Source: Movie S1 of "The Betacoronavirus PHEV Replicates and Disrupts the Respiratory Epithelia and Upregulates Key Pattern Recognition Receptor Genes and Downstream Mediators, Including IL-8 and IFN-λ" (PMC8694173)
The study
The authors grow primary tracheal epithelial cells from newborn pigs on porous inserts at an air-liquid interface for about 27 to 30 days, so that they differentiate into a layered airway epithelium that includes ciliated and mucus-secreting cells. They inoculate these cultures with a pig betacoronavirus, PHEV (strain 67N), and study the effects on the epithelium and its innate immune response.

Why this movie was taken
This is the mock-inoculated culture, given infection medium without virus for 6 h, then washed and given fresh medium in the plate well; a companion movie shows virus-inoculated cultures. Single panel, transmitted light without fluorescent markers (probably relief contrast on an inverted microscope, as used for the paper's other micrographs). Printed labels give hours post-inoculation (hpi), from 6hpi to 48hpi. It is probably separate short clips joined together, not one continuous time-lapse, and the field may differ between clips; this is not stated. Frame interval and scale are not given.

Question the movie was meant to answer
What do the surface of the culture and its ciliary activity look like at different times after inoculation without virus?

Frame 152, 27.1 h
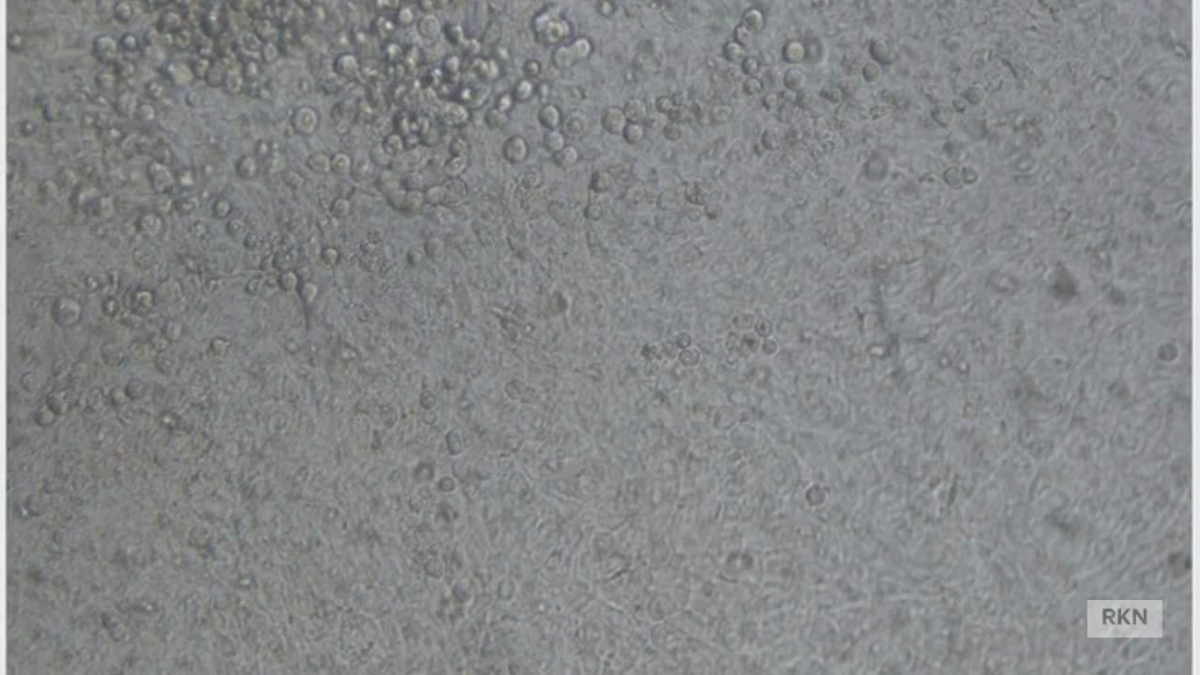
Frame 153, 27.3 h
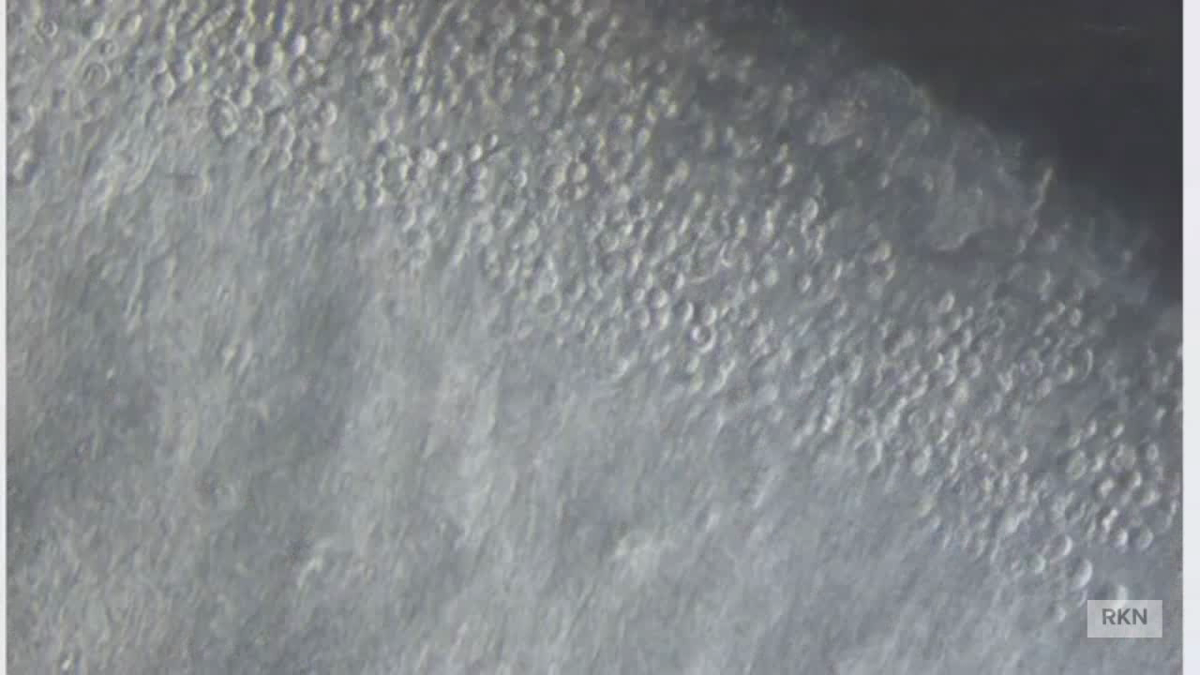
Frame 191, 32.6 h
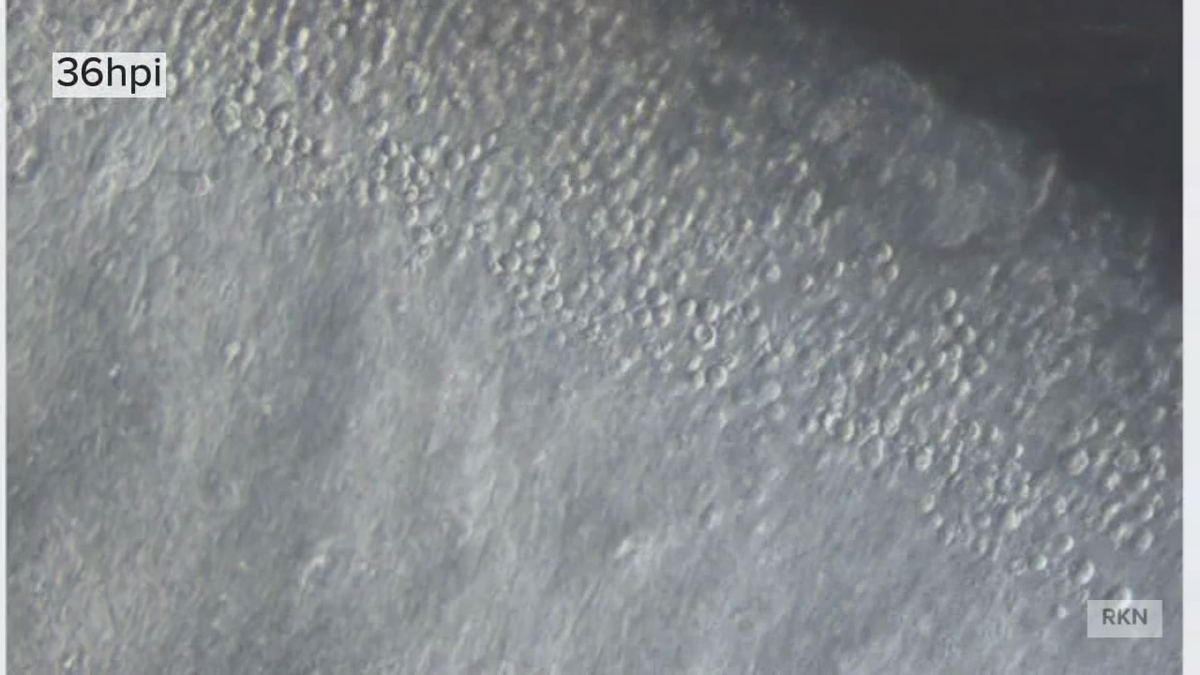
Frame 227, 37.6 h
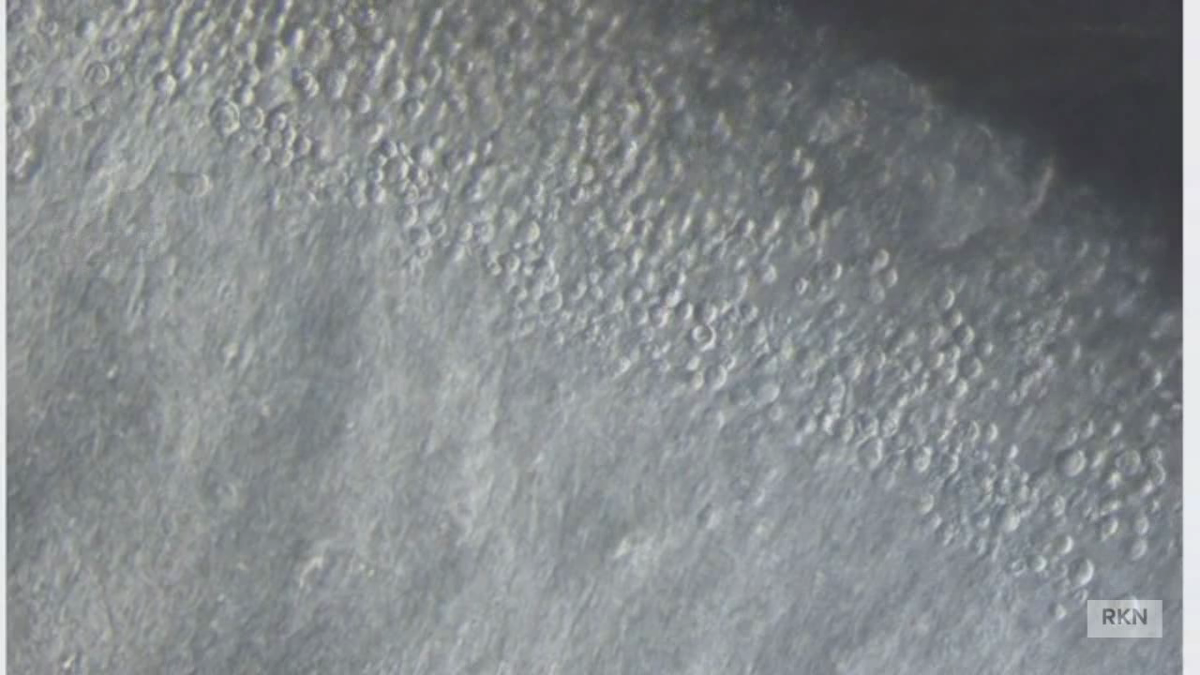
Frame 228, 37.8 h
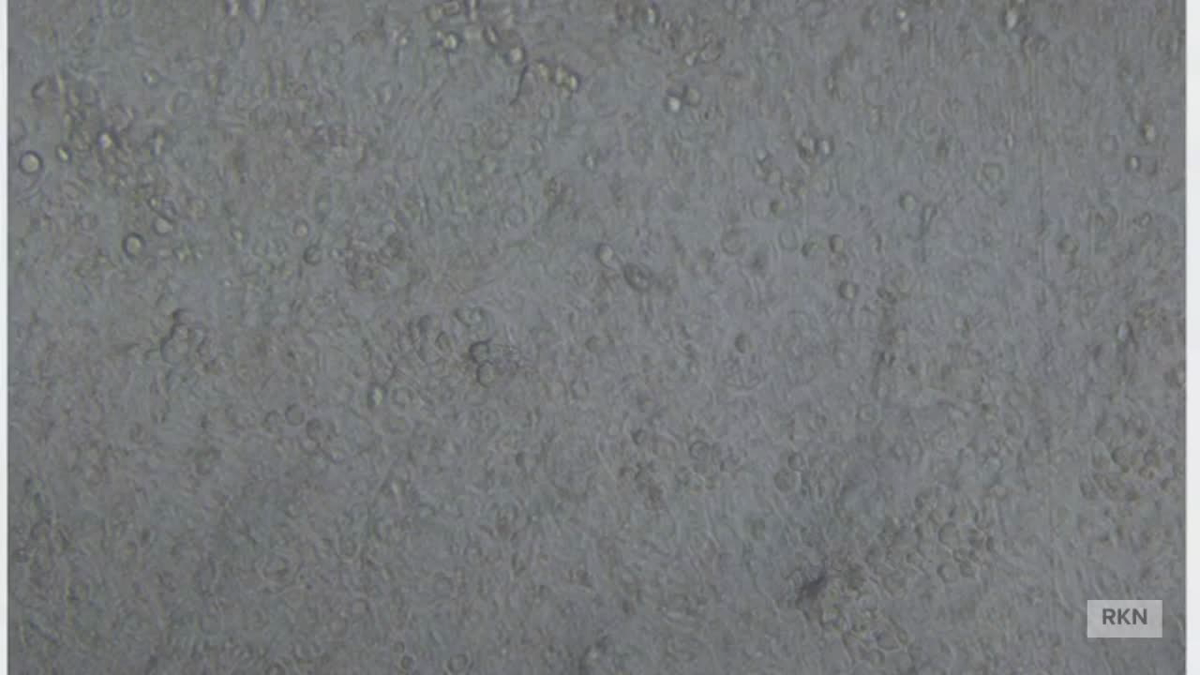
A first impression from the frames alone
Neighbouring cell groups turn in place in opposite senses on an uninfected epithelium. Seen: groups about four cells across turn in place, some clockwise and at least one counterclockwise. Cells slide past each other, while the inner margin and the ragged material stay put. Opposite senses side by side cannot come from stage drift, drainage or focus. Known: human bronchial cultures form circular ciliary domains of both senses. Inference: small ciliary vortices also form in this pig culture and use shed cells as natural tracers. The motion is local stirring, not transport. The background does not mention it, and it could serve as a functional readout to compare with PHEV cultures.

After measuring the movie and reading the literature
Loose cells swirl in opposite directions, uninfected culture
In an uninfected pig airway culture, small groups of loose round cells turn in place, three clockwise and one counterclockwise in the same view, most simply because beating cilia drive tiny whirlpools like those already known in human cultures, although the cilia themselves cannot be seen.

Two limits come first. The cilia are not visible, they were never stopped, and no flicker could be recovered from this compressed file, so the cause is inferred. And each time point is a single field.

Airway cells grown at an air surface carry cilia that push liquid along. In a dish with no outlet, that flow can close into whirlpools. The first reader thought they saw such whirlpools in the uninfected pig culture at 36 hpi, made visible by loose round cells.

The motion is real. A first impression of still cells and a coarse rigid fit spoke against it, but a local correlation map showed that most of the field stays fixed while a few patches rearrange. Optical flow gives four circulations: three clockwise, and one counterclockwise that is drawn out along the band. I first took this last one for two, but there is no return flow between its two centres. Scores are 8-18 px against a typical background of 0.24 px. Tracking image templates forwards and backwards agrees, with 44 against 1, 61 against 1 and 29 against 1 clockwise, and 39 against 0 counterclockwise, in the first 18 frames. Signs hold before and after the refocusing, though tracks are mixed during it. The top-left group also drifts sideways, so it is not pure turning.

Turning appears in 2 of 4 mock clips. At 48 hpi three joined cells turn counterclockwise by roughly 28 degrees. It appears in 0 of 4 PHEV clips, where planted rotations would have been detected. With different positions and perhaps stuck cells, that is no result about infection.

The likely cause is ciliary beating arranged in small circular domains. Human bronchial cultures show this, from a few cells to the whole dish, with both senses in one chamber and dead cells as tracers (PMC5799192). The source paper reports active ciliary movement but no swirls, and Figs 1-3 and Table S1 show no flow. Passive eddies near the border remain a rival at about 12%. Absence of net transport is not established. Frame rate and scale are missing, so no real speed can be given.

The observation stands, and the reader's explanation is the best available but unproved. What is left as new is only the pig case, which a limited search did not find in print. The deciding experiment is tracer beads with reversible ciliary arrest, in many fields of matched inserts scored blind.

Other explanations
1. Stage drift, focus or drainage as one shared field: excluded as the cause (<1%); shared motion is 1-3 px, turning is local, of both senses, and present before and after refocusing. Refocusing does add noise.
2. Compression artefact: about 2%; two methods agree, still regions give zero, cells can be followed by eye.
3. Passive eddies from drainage, convection or evaporation near the dark border: about 12%. Seen mainly near the border, which speaks for it; the 48 hpi group has no border in view, and still cells lie between swirls, which speak against. Needs ciliary arrest.
4. Active collective rotation by living cells: about 4%. Rounded bodies slide past still neighbours; real elapsed time is unknown, so slow cell movement cannot be fully ruled out.
5. Cells spinning on their own cilia: about 1-2%; neighbours circulate around shared centres.

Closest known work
Nearest, PMC5799192 (opened by passages), human bronchial cultures: circular ciliary domains of radius about 10 micrometres (a few cells) up to the whole chamber; several clockwise and counterclockwise swirls coexist in one chamber; dead cells/fragments in mucus leave trails. Same: small size in cells, both senses, cells as tracers. Different: species, and there the cilia under the swirls were mapped. Left as new: only the pig tracheal case, without cilia data.
PMC7242329 and PMC4975472 (listing text only): models of ciliary direction and of swirling mucus in human cultures.
PMC13435718 (opened, word search): pig ALI cultures with Mycoplasma; no match for swirl, vort, rotat, circular, whirl, Movie or "ciliary movement".
PMC11209522 (opened by passages): same PHEV system; ciliary disruption, no swirls in those passages.
PMC6025731 and PMC5177954 (listing text only): pig airway cultures; no swirl in that text.

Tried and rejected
- A first look suggested still cells and only refocusing, and a rigid-patch rotation fit found almost no rotation although it recovered planted rigid turns (21/21 and 20/21). Probably its coarse grid and rigid model missed shearing patches; local correlation, flow and tracking overruled it.
- Two separate counterclockwise swirls: rejected, they form one elongated loop.
- A further candidate at (792,134) was weak, 3.2 px; a counterclockwise score at (1008,348) is probably the shear edge of the right swirl. Neither counted.
- Ciliary flicker under the swirls: no signal distinguishable from still regions; the compression makes this uninformative.
- A check gave no output; a check stopped before the PHEV clips and was replaced by a check. Motion of the printed label and watermark was excluded.

